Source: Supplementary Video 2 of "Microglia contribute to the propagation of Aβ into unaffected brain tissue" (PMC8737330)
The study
The authors graft wild-type embryonic neurons into the cortex of 5xFAD mice, a model of Alzheimer's disease, and alter microglia in several ways to test whether these cells play a part in amyloid beta appearing in the grafts. One of the alterations is loss of the gene Irf8.

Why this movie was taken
It is part of the description of microglia in Irf8-/- mice, under resting conditions, with no laser lesion; a companion movie shows an Irf8+/- mouse. Microglia are green, from GFP expressed from one copy of the Cx3cr1 locus. No other marker is described for this movie. The methods describe two-photon imaging through a cranial window over the somatosensory cortex of anaesthetised mice aged 12-14 weeks. Single panel, 5 frames, no printed clock. The frame interval is not stated for this resting movie (the related lesion recordings were taken every 5 min). Scale bar 10 µm.

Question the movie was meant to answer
What do the cell bodies and processes of Irf8-/- microglia do over time in the undisturbed living brain?

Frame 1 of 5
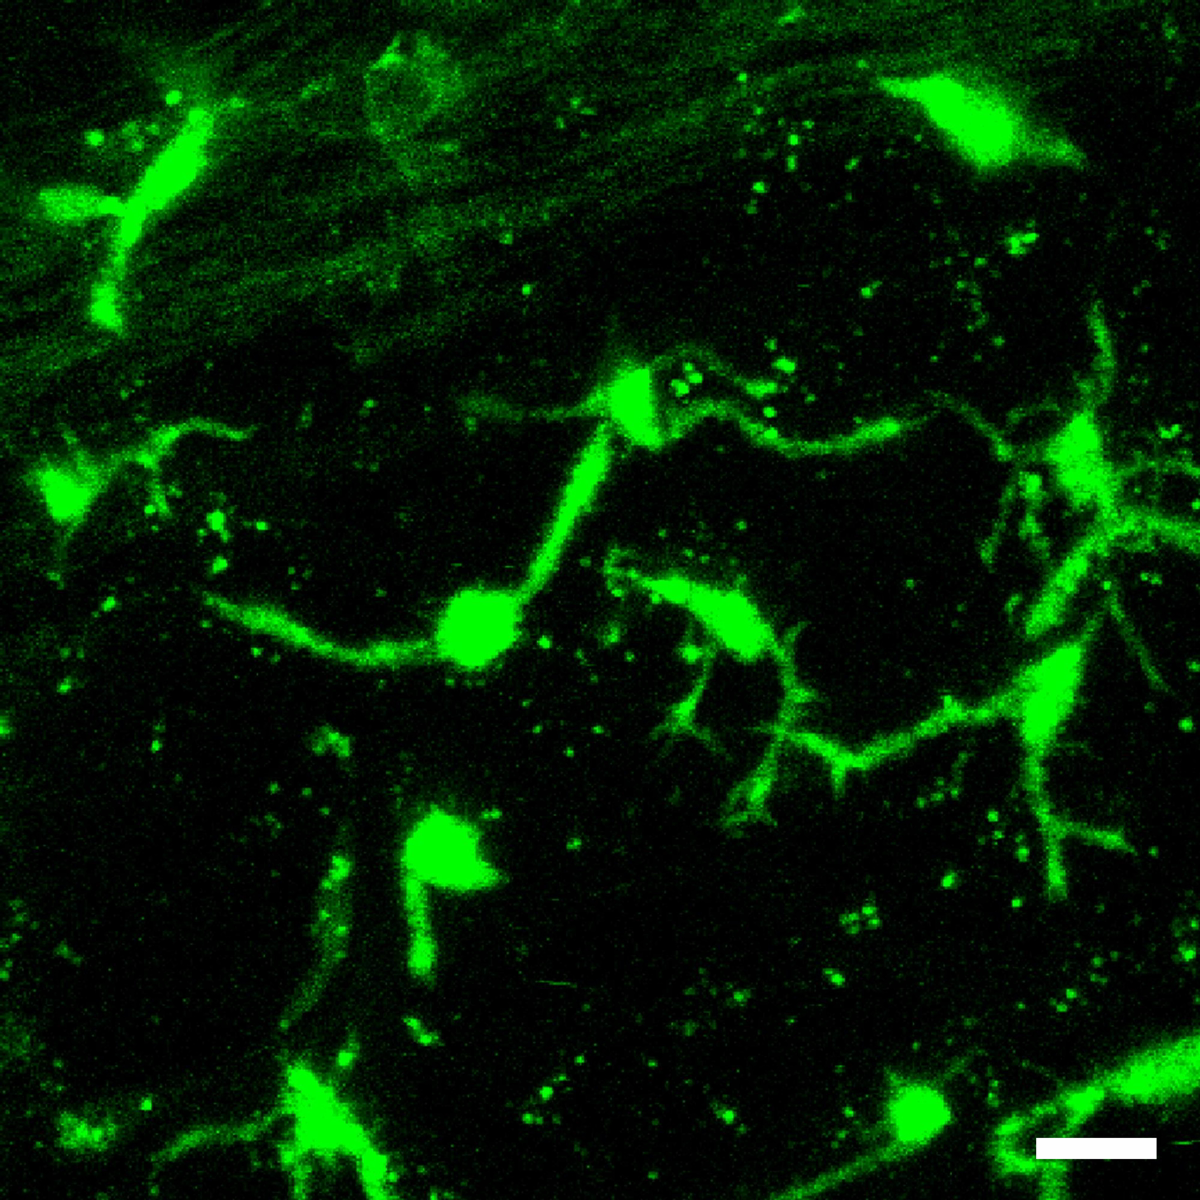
Microglia are the brain's resident macrophages. In healthy cortex their cell bodies mostly stay put, each within its own territory, while finely branched processes extend and retract to sample synapses, vessels and debris. IRF8, working with PU.1, helps establish and maintain their mature gene programme. In other studies, its loss leaves microglia with thicker, less branched processes (PMC3498170, PMC3546867) and little P2ry12 expression (PMC10461927), a receptor needed to send processes toward damage but not for resting surveillance (PMC5783715). With no lesion here, the movie tests their spontaneous behaviour: whether processes still survey, and whether cell bodies stay anchored.

At this moment the Irf8-/- cells, filled with Cx3cr1-driven GFP, have sparse, coarse arbors. One round cell has just two long, almost unbranched processes, one reaching a neighbour's cell body about 23 µm away; another has a single stub and a short corner on its side. Several cells on the opposite side retain side branches, so simplification is uneven. Cell bodies lie close together and some processes meet. Territorial spacing may be loosened, or the cells may simply be more numerous, as reported for Irf8-deficient cortex (PMC3498170); thin or out-of-plane branches may also be missed.

Faint fibres along one edge are probably meningeal collagen, so the elongated, poorly branched cells there could be border macrophages, which also express Cx3cr1. The scattered puncta may be autofluorescent granules, cell fragments or process cross-sections. Motility cannot be judged yet.

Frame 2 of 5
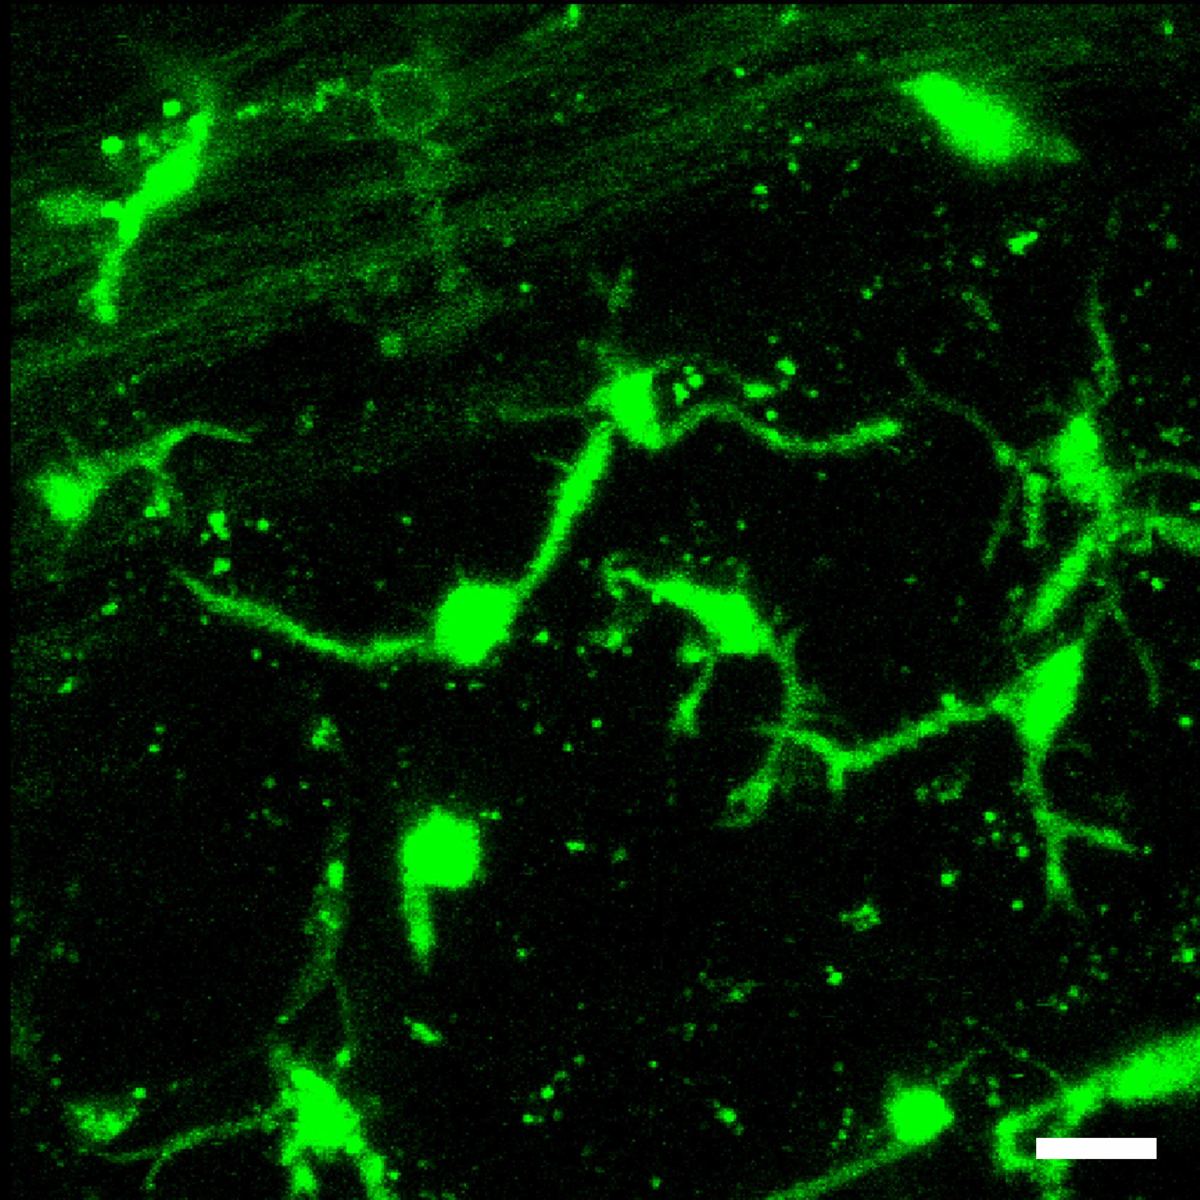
The Irf8-/- microglia keep their cell bodies anchored, within about 0.6 µm, while the ends of their processes change, so surveillance seems to continue on simplified arbors. The round two-armed cell's free process reaches about 2-3 µm further out, ending in a finer tip, and a thin side twig appears on the thick arm joining it to its neighbour. Such growth would probably depend on local actin assembly. Elsewhere the central cell loses the splayed end of one branch, and the single-stub cell draws in its side corner by about 2 µm and shortens its stub by about 1 µm, leaving a rounder outline. Extension and loss therefore coexist, with no common direction that would suggest a shared attractant.

The most branched cell's thin process facing the upper cell now runs about 4 µm past its earlier end and bends away, while the upper cell's own tip falls short. The link between the two is no longer visible, so that contact may be transient. However, the presumed meningeal fibres brighten by about a quarter, so the imaged slice has probably moved nearer the brain surface. That alone could reveal shallow tips and hide deeper ones, and some of these gains and losses may be changes of view. Without the frame interval, speed cannot be given.

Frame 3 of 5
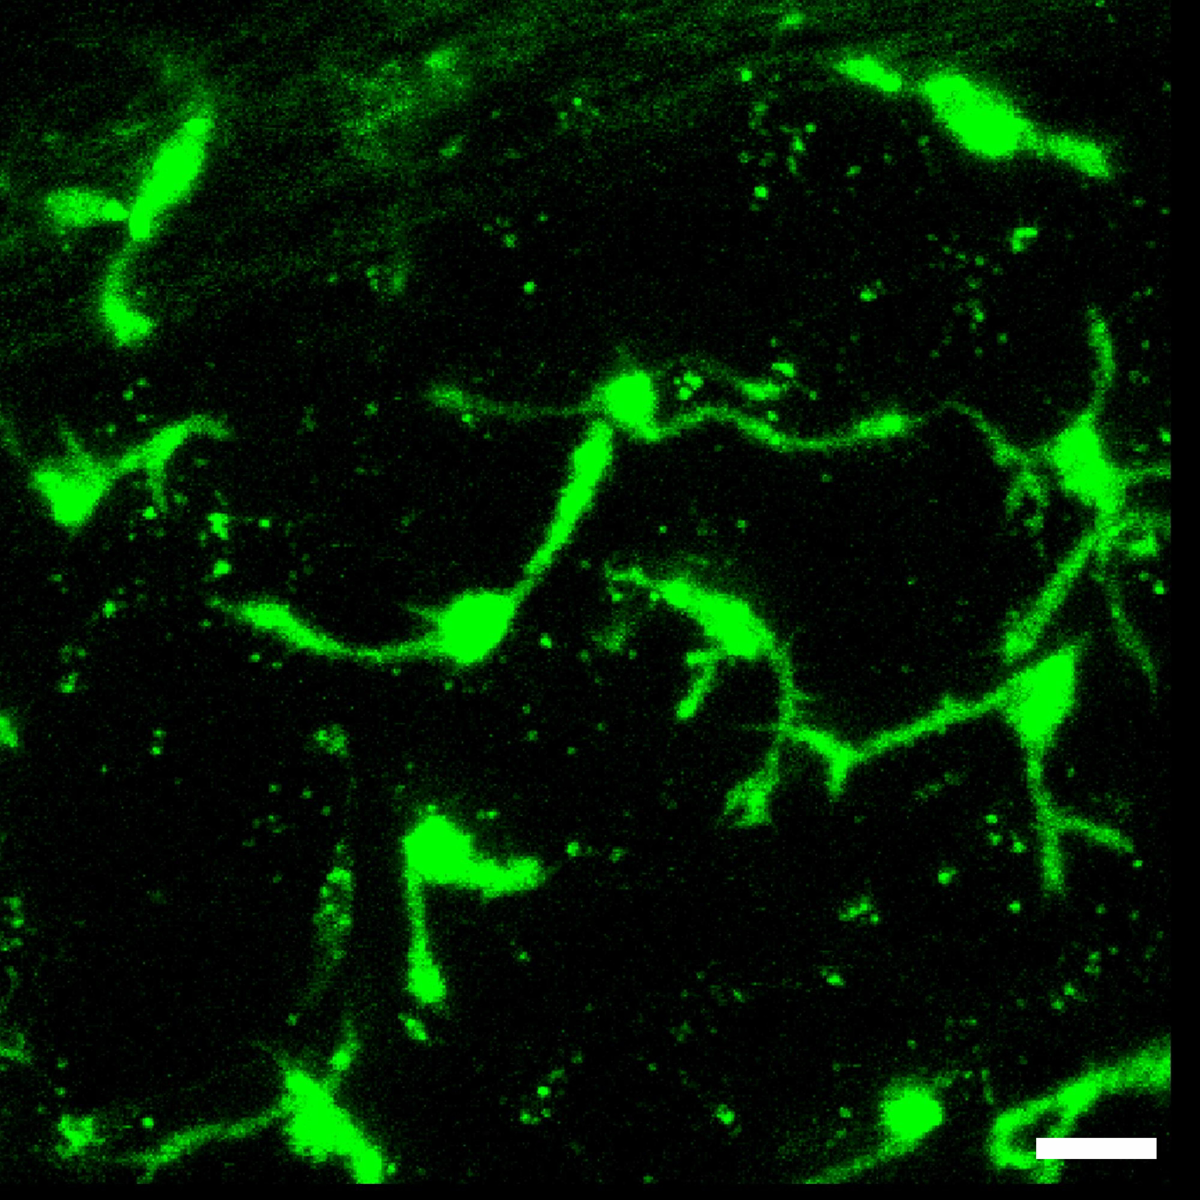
The imaged slice probably drops deeper into the cortex, so the arms that several Irf8-/- cells now seem to gain together cannot be read simply as growth. The meningeal fibres fall to less than half their previous brightness. The single-stub cell shows a thick side arm reaching about 5 µm beyond its last outline, at the place where a short corner stood in the first frame, and its stub ends about 3-4 µm further out in a swollen tip. An elongated superficial cell on the far side shows a narrow-necked, blunt arm at each end, roughly 3-6 µm longer than before, and the other superficial cell's lower end bends and swells.

Arms that slope downward would come into view together in this way, whereas simultaneous outgrowth by separate cells would need a shared trigger that nothing here reports. If part of the change is real, it is blunt protrusion, probably pushed out by actin assembly, without the cell bodies moving by more than about 0.6 µm.

The two-armed cell's free tip falls back by about 3 µm, and the branched cell's thin reach from the last frame disappears, as expected if both tips lie shallow. The upper cell's opposite process now ends in a bright bulb about 3 µm beyond its end in the first frame; it was too dim to measure in between. A faint link between the upper cell and the branched arbor is visible again.

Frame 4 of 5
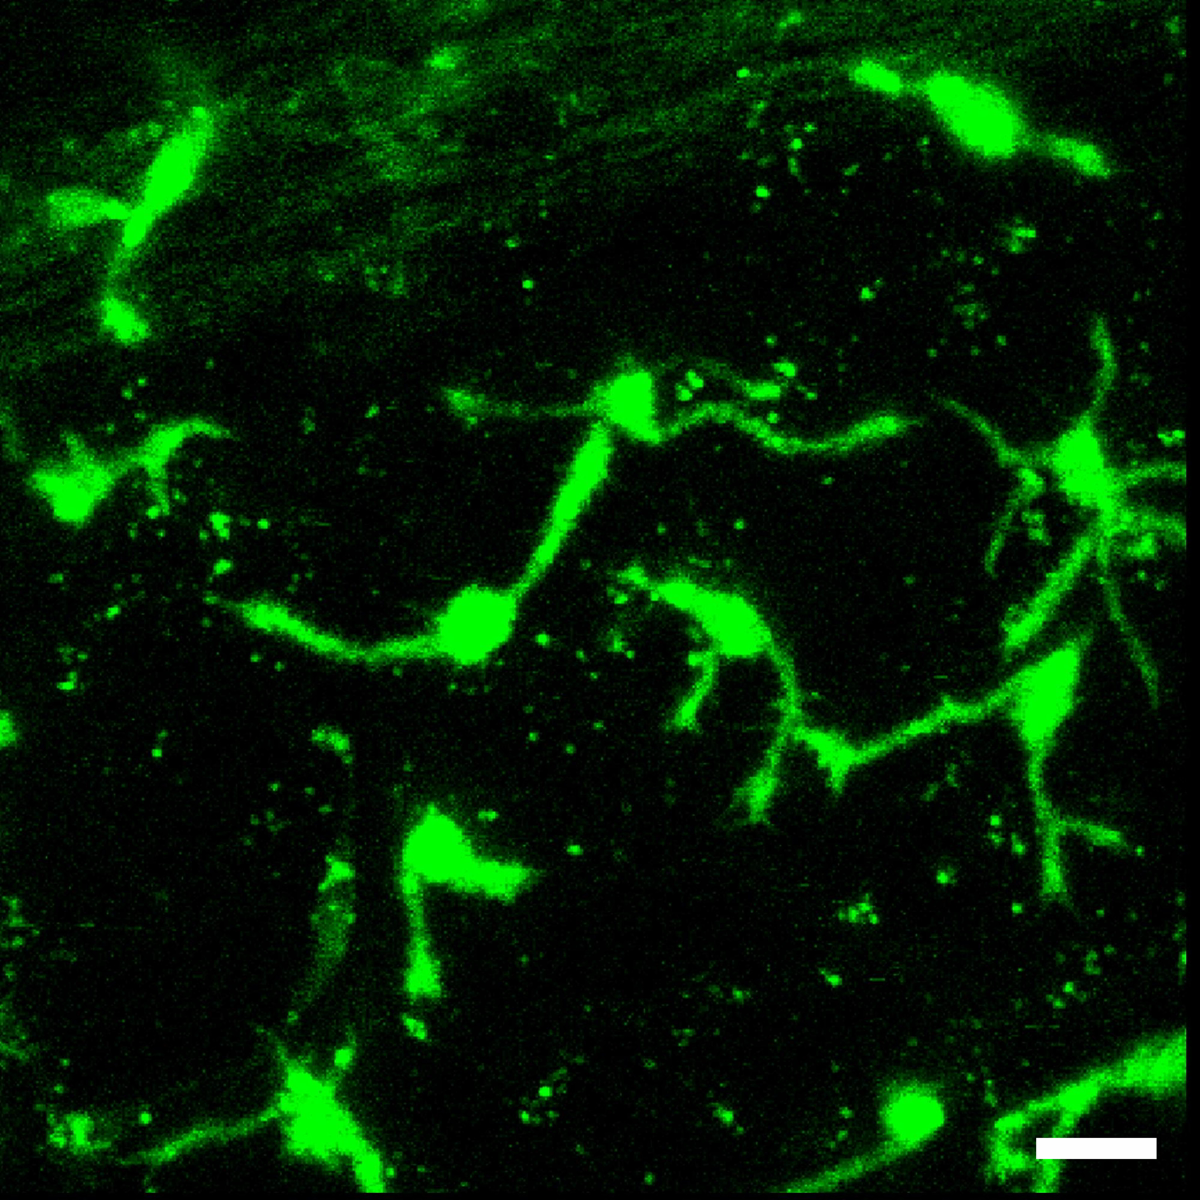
The single-stub Irf8-/- cell holds both its arms but adds no length: each ends about 0.6-0.8 µm shorter, and the cell body stays in place. The elongated superficial cell likewise keeps a blunt arm at each end. The meningeal fibres recover about a third of the brightness they had lost, so the slice is probably moving back toward the surface but is still deep, and the small pullback is in the direction that shift would give. Either these arms are stable or they remain in view; nothing here resembles a migrating cell.

Fine processes also differ. The most branched cell's curled tuft gives way to a thin, straight process about 4-5 µm longer, but this follows the same course and ends at nearly the same place as one seen in the first two frames. A persistent slender branch has more likely returned to view than been built anew, so these mutant microglia maintain some fine branches. The central cell narrows the splayed end of its lower branch and loses short spikes nearby, while a neighbouring branch opens a small foot-like tip. The upper cell's bulb-tipped process ends about 1 µm closer to the body and a gap reappears in its link with the branched cell, changes that shifting focus could also explain.

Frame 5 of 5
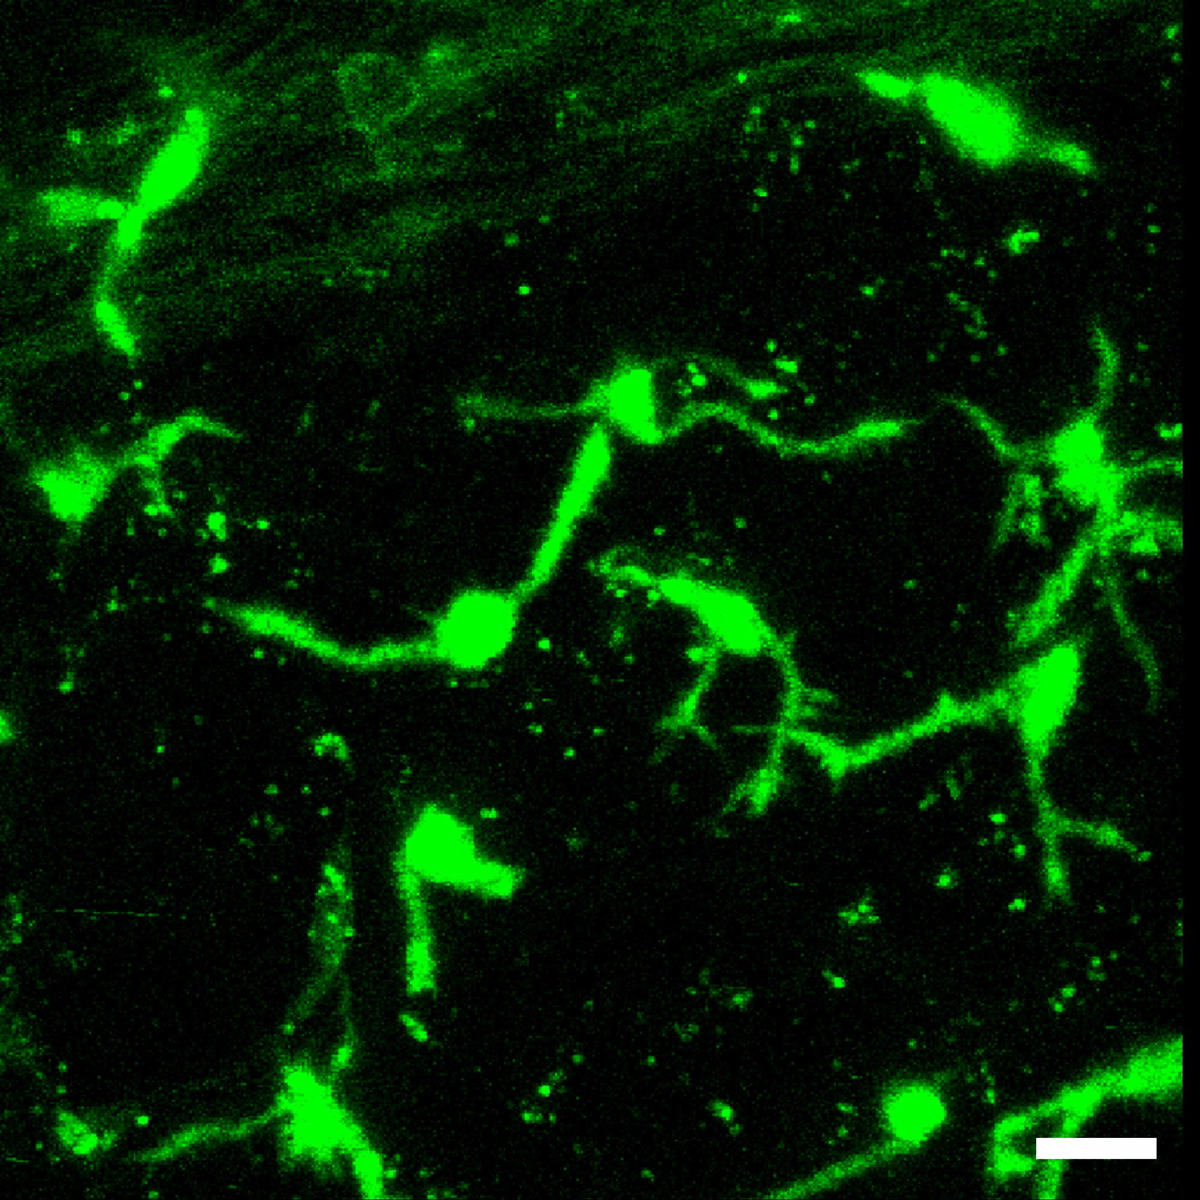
The central Irf8-/- cell switches from losing short spikes to sprouting them: fine twigs about 2-4 µm long appear at both lower branch tips and along the stem between them, while its opposite process extends about 2-3 µm into a thin, curved end. These twigs are the strongest sign of real growth so far, because the meningeal fibres are almost as bright as in the previous frame and the stem spikes reach further than in any earlier one. Such slender sprouts are probably actin-based filopodia, so the earlier losses look like turnover rather than progressive simplification.

Elsewhere the most branched cell's straight process shortens by about 2 µm but remains, beside a small tuft. The single-stub cell shortens its newer arm by about 1 µm without its body following. The bent lower end of one superficial cell straightens and reaches about 1 µm further. The ring-shaped cell among the meningeal fibres sharpens again, so the slice may still differ slightly.

Across the five frames, cell bodies stay anchored, within about 1 µm, while process tips vary around a stable layout; the last frame resembles the first as closely as it resembles its own neighbour. Irf8 loss therefore does not visibly abolish resting motility, but fine twigs show this better than the large arms, whose changes follow the depth of the slice. Whether Irf8 loss slows motility cannot be told without timing and a depth-matched comparison.

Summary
Irf8-/- microglia keep their cell bodies in place while the ends of their processes vary around a stable layout. Surveying microglia normally balance actin-driven extension against withdrawal; here that balance plays out on sparse, uneven arbors. Times are frame numbers only, as the interval is unknown.

In frames 1-2 the thick process joining two neighbouring cells is already present, and it persists to frame 5. The single-stub cell has a short side corner in frame 1, loses it in frame 2, shows a thick side arm in frame 3, and keeps it, progressively shorter, in frames 4 and 5. An elongated superficial cell shows longer arms at both ends from frame 3 in the same order. The central cell shows splayed, twiggy ends in frames 1 and 5 and fewer in between.

Much of this follows imaging depth. The meningeal fibres are brightest in frame 2, then frame 1, nearly equal in frames 4 and 5, and faintest in frame 3. The single-stub cell's two arms and the superficial cell's arms are shortest when the fibres are brightest and longest when they are faintest. Sloping arms moving in and out of the slice would give that pattern, so their apparent growth in frame 3 is not secure.

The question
The movie answers partly. Across all five frames the bodies of Irf8-/- microglia stay within about 1 µm, with no clear relocation, division or loss, and most major branches keep their layout. The large changes in arm length are explained at least as well by depth as by growth. The better evidence for resting motility comes from frames 4 to 5, where the fibres hardly change in brightness yet the central cell shows new spikes that reach further than in any earlier frame. Fine remodelling therefore probably persists without IRF8. That would fit other work: loss of Irf8 lowers P2ry12 expression (PMC10461927), but P2Y12 serves growth toward damage rather than resting surveillance (PMC5783715).

In the resting Irf8+/- companion, bodies also stay put, but they carry many thin, beaded processes in place of a few coarse arms. The clearest difference is thus in the form of the arbor, and so probably in how much tissue each cell can sample. Whether the mutant processes move more slowly cannot be told: the timing is not stated, and the companion shows no meningeal fibres, so it is probably not matched in depth.

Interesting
First, two cell bodies share a thick, nearly unbranched process through all five frames. It could mark sister cells after division or lost contact avoidance; overlap in depth is also possible. The persistence is clear, the cause a guess. Mosaic two-colour labelling, EdU and electron microscopy would separate these.

Second, neighbouring cells of one genotype differ greatly: one has one or two blunt arms, others retain fine branches. This could reflect local signals, uneven dependence on IRF8 or mixed identity, since superficial cells may be border macrophages. I am confident of the variation, not the cause. P2RY12, TMEM119 and CD206 staining after tracking in z-stacks would test it, allowing for the loss of P2ry12 in these mutants.

Third, a cluster of bright puncta beside the upper cell's body stays nearly in place throughout, and about a third to two thirds of all puncta recur at the same spot between any two frames, far above chance. The stable ones could be uncleared debris or autofluorescent granules inside another cell; those that come and go may be processes crossing the slice. The Irf8+/- companion also contains many puncta, including a stable row of beads, so they are not special to the mutant. Spectral imaging, a GFP-negative control and lysosome labelling would help.

